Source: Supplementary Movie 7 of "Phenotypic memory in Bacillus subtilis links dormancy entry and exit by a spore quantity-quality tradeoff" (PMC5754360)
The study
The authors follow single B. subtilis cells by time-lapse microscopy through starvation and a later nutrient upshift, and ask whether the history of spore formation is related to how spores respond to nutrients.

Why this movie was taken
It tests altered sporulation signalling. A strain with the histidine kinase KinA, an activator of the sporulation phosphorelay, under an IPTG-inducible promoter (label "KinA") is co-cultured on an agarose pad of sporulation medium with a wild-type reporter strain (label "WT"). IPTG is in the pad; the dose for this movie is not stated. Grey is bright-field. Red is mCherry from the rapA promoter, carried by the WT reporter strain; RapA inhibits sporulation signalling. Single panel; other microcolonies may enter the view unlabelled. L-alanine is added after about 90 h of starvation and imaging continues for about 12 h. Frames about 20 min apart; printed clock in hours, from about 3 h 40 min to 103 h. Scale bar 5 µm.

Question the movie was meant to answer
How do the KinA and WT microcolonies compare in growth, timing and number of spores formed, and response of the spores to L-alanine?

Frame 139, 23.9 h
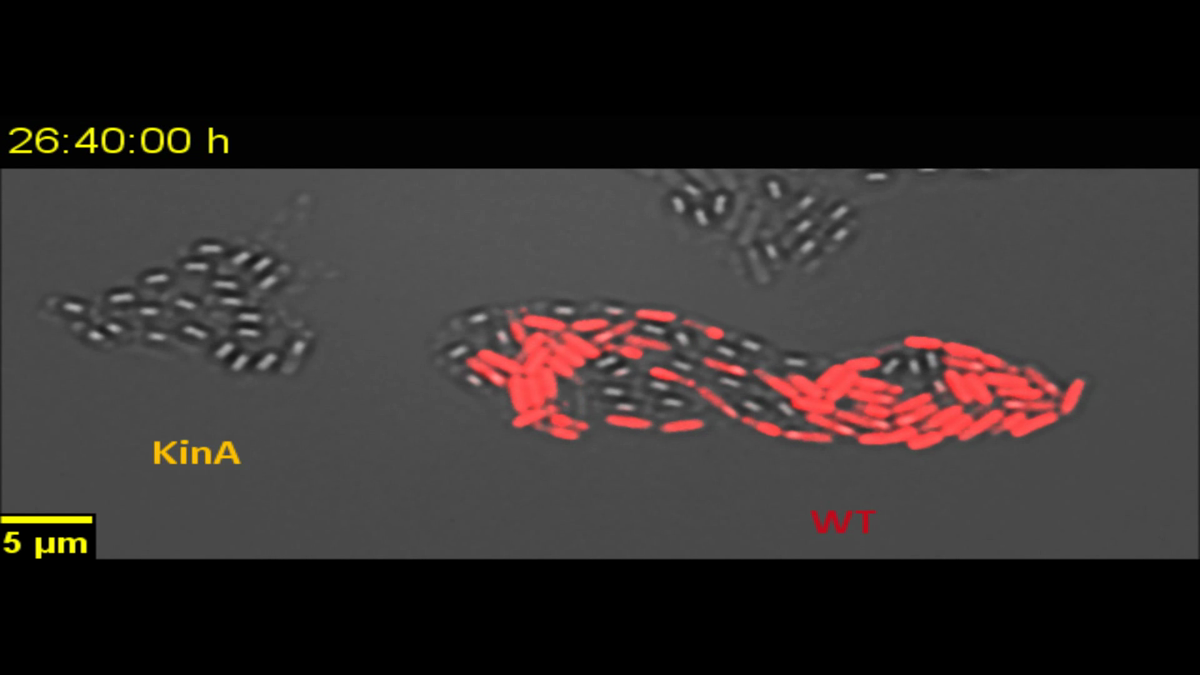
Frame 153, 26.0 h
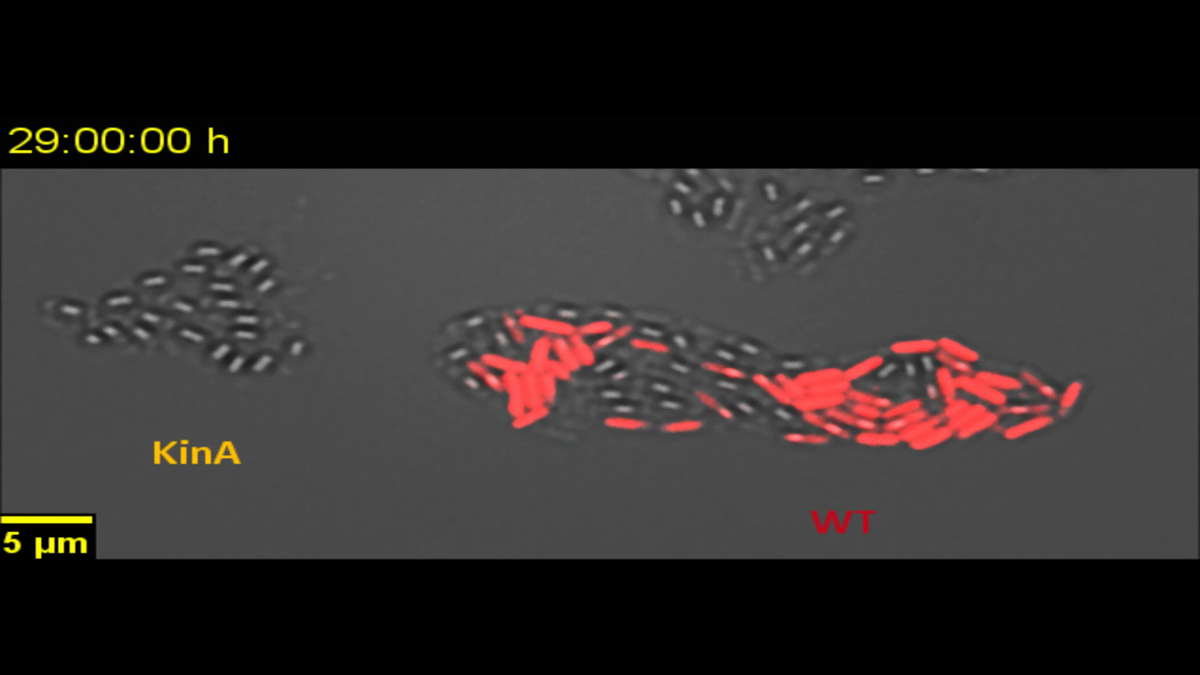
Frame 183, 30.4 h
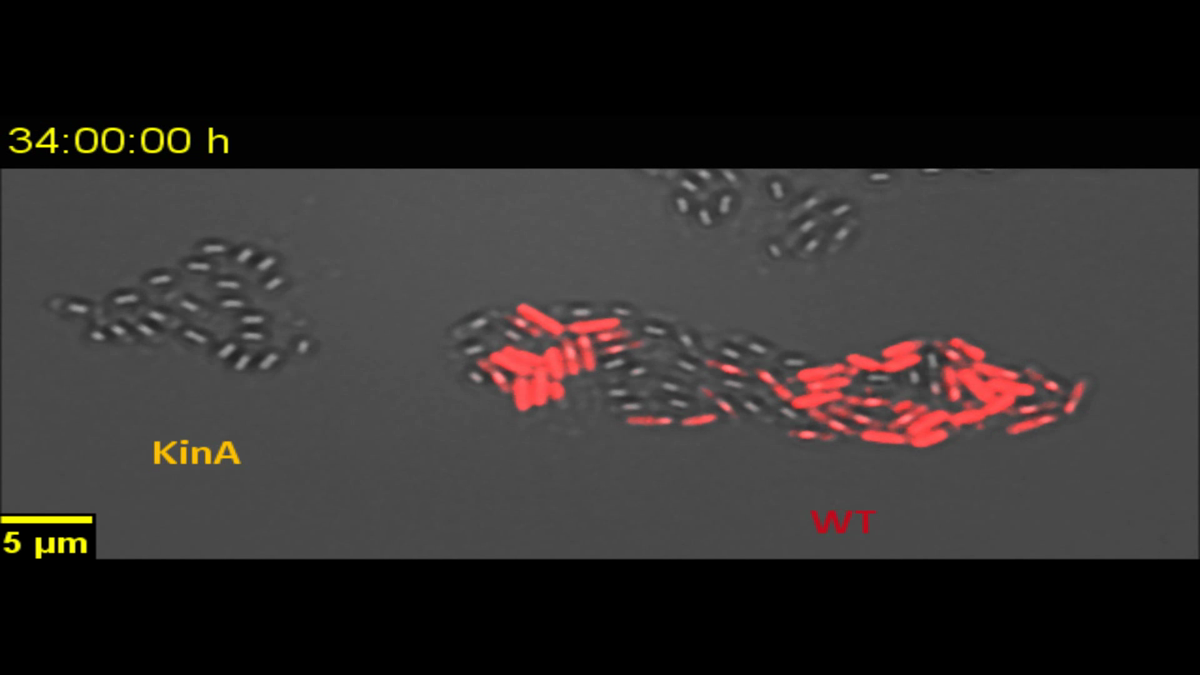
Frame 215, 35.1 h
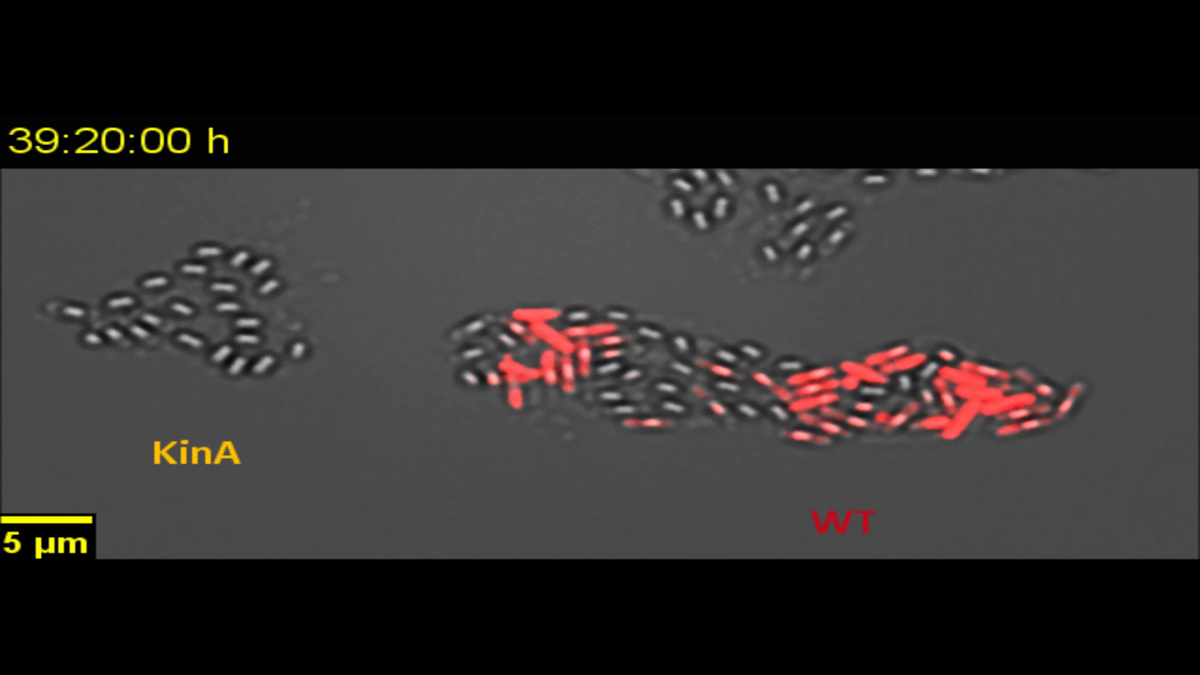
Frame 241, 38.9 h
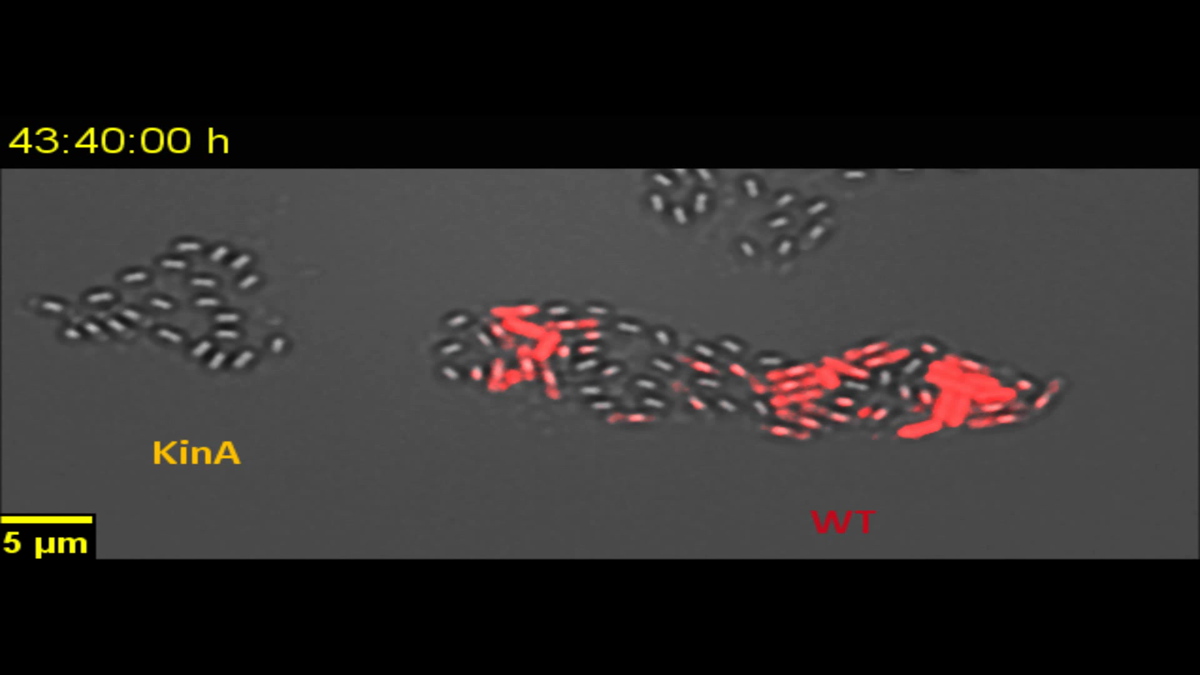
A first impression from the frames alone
Cells that strongly expressed rapA sporulate late, and none of their spores visibly grows out. Seen: after a two to three hour pause, nearly thirty WT spores form inside strongly mCherry-positive cells from about 23 to 46 h. The spores keep the tint for tens of hours. After L-alanine many tinted spores lose refractility, but no tinted spore becomes a rod by 103 h. Inference: rapA activity may delay commitment rather than block it, and the retained reporter serves as a readable record of the parent cell's history. Tint and late birth are almost fully entangled, so rapA itself may be irrelevant to spore quality.

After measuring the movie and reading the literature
Late, rapA-bright spores fail to regrow: already published
In one wild-type colony, none of 29 red-tinted, late-born spores regrew within about 10 hours of imaging after L-alanine, while 5 of 26 untinted spores did, as the source paper already reports and attributes to late spores inheriting less of the enzyme alanine dehydrogenase.

What could not be tested comes first. No movie deletes or pulses rapA, this colony is not imaged past 103 h, and within it age and tint cannot be separated: no tinted spore was born before 20 h and just one untinted spore was clearly late.

A starving B. subtilis cell may sporulate at once or keep dividing and do so later. Here the wild-type colony carries mCherry on the rapA promoter, so red marks cells making an inhibitor of sporulation signalling. The green channel shows bright-field without the red overlay, which lets spores be followed inside red cells.

The observation holds. Of 55 tracked spores, 29 are tinted and 26 are not. Tinted spores became refractile at a median of 30.0 h, untinted ones at 14.7 h. The times shift with threshold, and the pause is one to three hours. By 103 h, 0 of 29 tinted and 5 of 26 untinted spores had grown out, p = 0.019; a looser spot list gives p = 0.065. More tinted spores were still bright at 93 h (11 of 32 against 3 of 29), so slow germination contributes, but 21 of 32 had dimmed without growing out.

Two other movies agree: all 7 circled outgrowers in Movie 2 are untinted, and none of about 10 bright spores in Movie 3 grew out. Movie 8 was not scored. Movie 5 breaks the link: with alanine dehydrogenase (Ald) induced in the mothers of late spores, at least 8 of 12 circles enclose a tinted spore.

So the interpretation is partly right. Red records the mother's history and goes with delay. The reader's doubt that rapA matters for spore quality is supported by the Ald rescue, not by this movie. That rapA itself delays commitment is untested here; loss of spo0E, rapA and rapB together shortened deferral by about one cycle elsewhere.

The paper already has all of this. Fig. 5d plots tint against sporulation time, the text says only weakly fluorescent spores grew out, Fig. 2d and Supplementary Fig. 5 show no late-spore outgrowth on L-alanine, Fig. 8 shows less Ald in late spores, and Fig. 10c shows this field. 'None' is confined to pad-grown spores on L-alanine: late spores revive in LB and from liquid culture.

One small lead remains: the five outgrowers were among the earliest untinted spores (p = 0.001), found after the fact and predicted by dilution.

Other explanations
1. RapA or the mCherry burden spoils the spore, about 3%. For: 0 of 29 tinted grew out. Against: in Movie 5 at least 8 of 12 circles enclose tinted spores. Not separable inside Movie 7.
2. Late spores are merely younger at the upshift, about 5%. For: born up to about 30 h later. Against: late spores did not catch up over 120 days in buffer (Fig. 6c); Ald rescues equally young spores.
3. Slower germination is the whole cause, about 7%. For: 11 of 32 tinted against 3 of 29 untinted still bright; Fig. 3b shows late spores germinating more slowly. Against: 21 of 32 tinted had dimmed by then and none grew out; Fig. 3b reaches about 0.93 by 2 h; final germination frequencies do not differ (Supp. Fig. 1) and Ald leaves germination unchanged (Supp. Fig. 6) (captions).
4. Chance in this colony, about 5%: five events, p = 0.019 or 0.065. Against: Movies 2 and 3.
5. Tint lost on outgrowth, so that a tinted outgrower is missed, under 5%. Against: the five outgrowers were already untinted at frame 617, and tinted outgrowers stay visibly pink in Movie 5.

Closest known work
PMC5754360 (opened; source paper): same strain, assay, field and conclusion. Left over: only the count for this one colony, which is not a new finding.
PMC3269414 (opened): deleting spo0E, rapA and rapB together shortened sporulation deferral by about one cell cycle without abolishing it. Same: deferral and a modest phosphatase role. Differs: the passages read do not treat outgrowth.
PMC7407067 (opened): returned the MalS paper, no match for memory; not relevant.

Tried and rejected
First tracking pass mixed in border, debris and mother-cell detections and gave rho 0.19; filtering on late refractility left 55 spores and 0.80. KinA timings are not used, since that list contained border noise. Tint as a graded clock within late spores was rejected: rho -0.02. Red rods late in Movie 2 and Movie 8 are not tinted outgrowers: rods are first grey and redden later. Four literature searches gave no closer independent report.

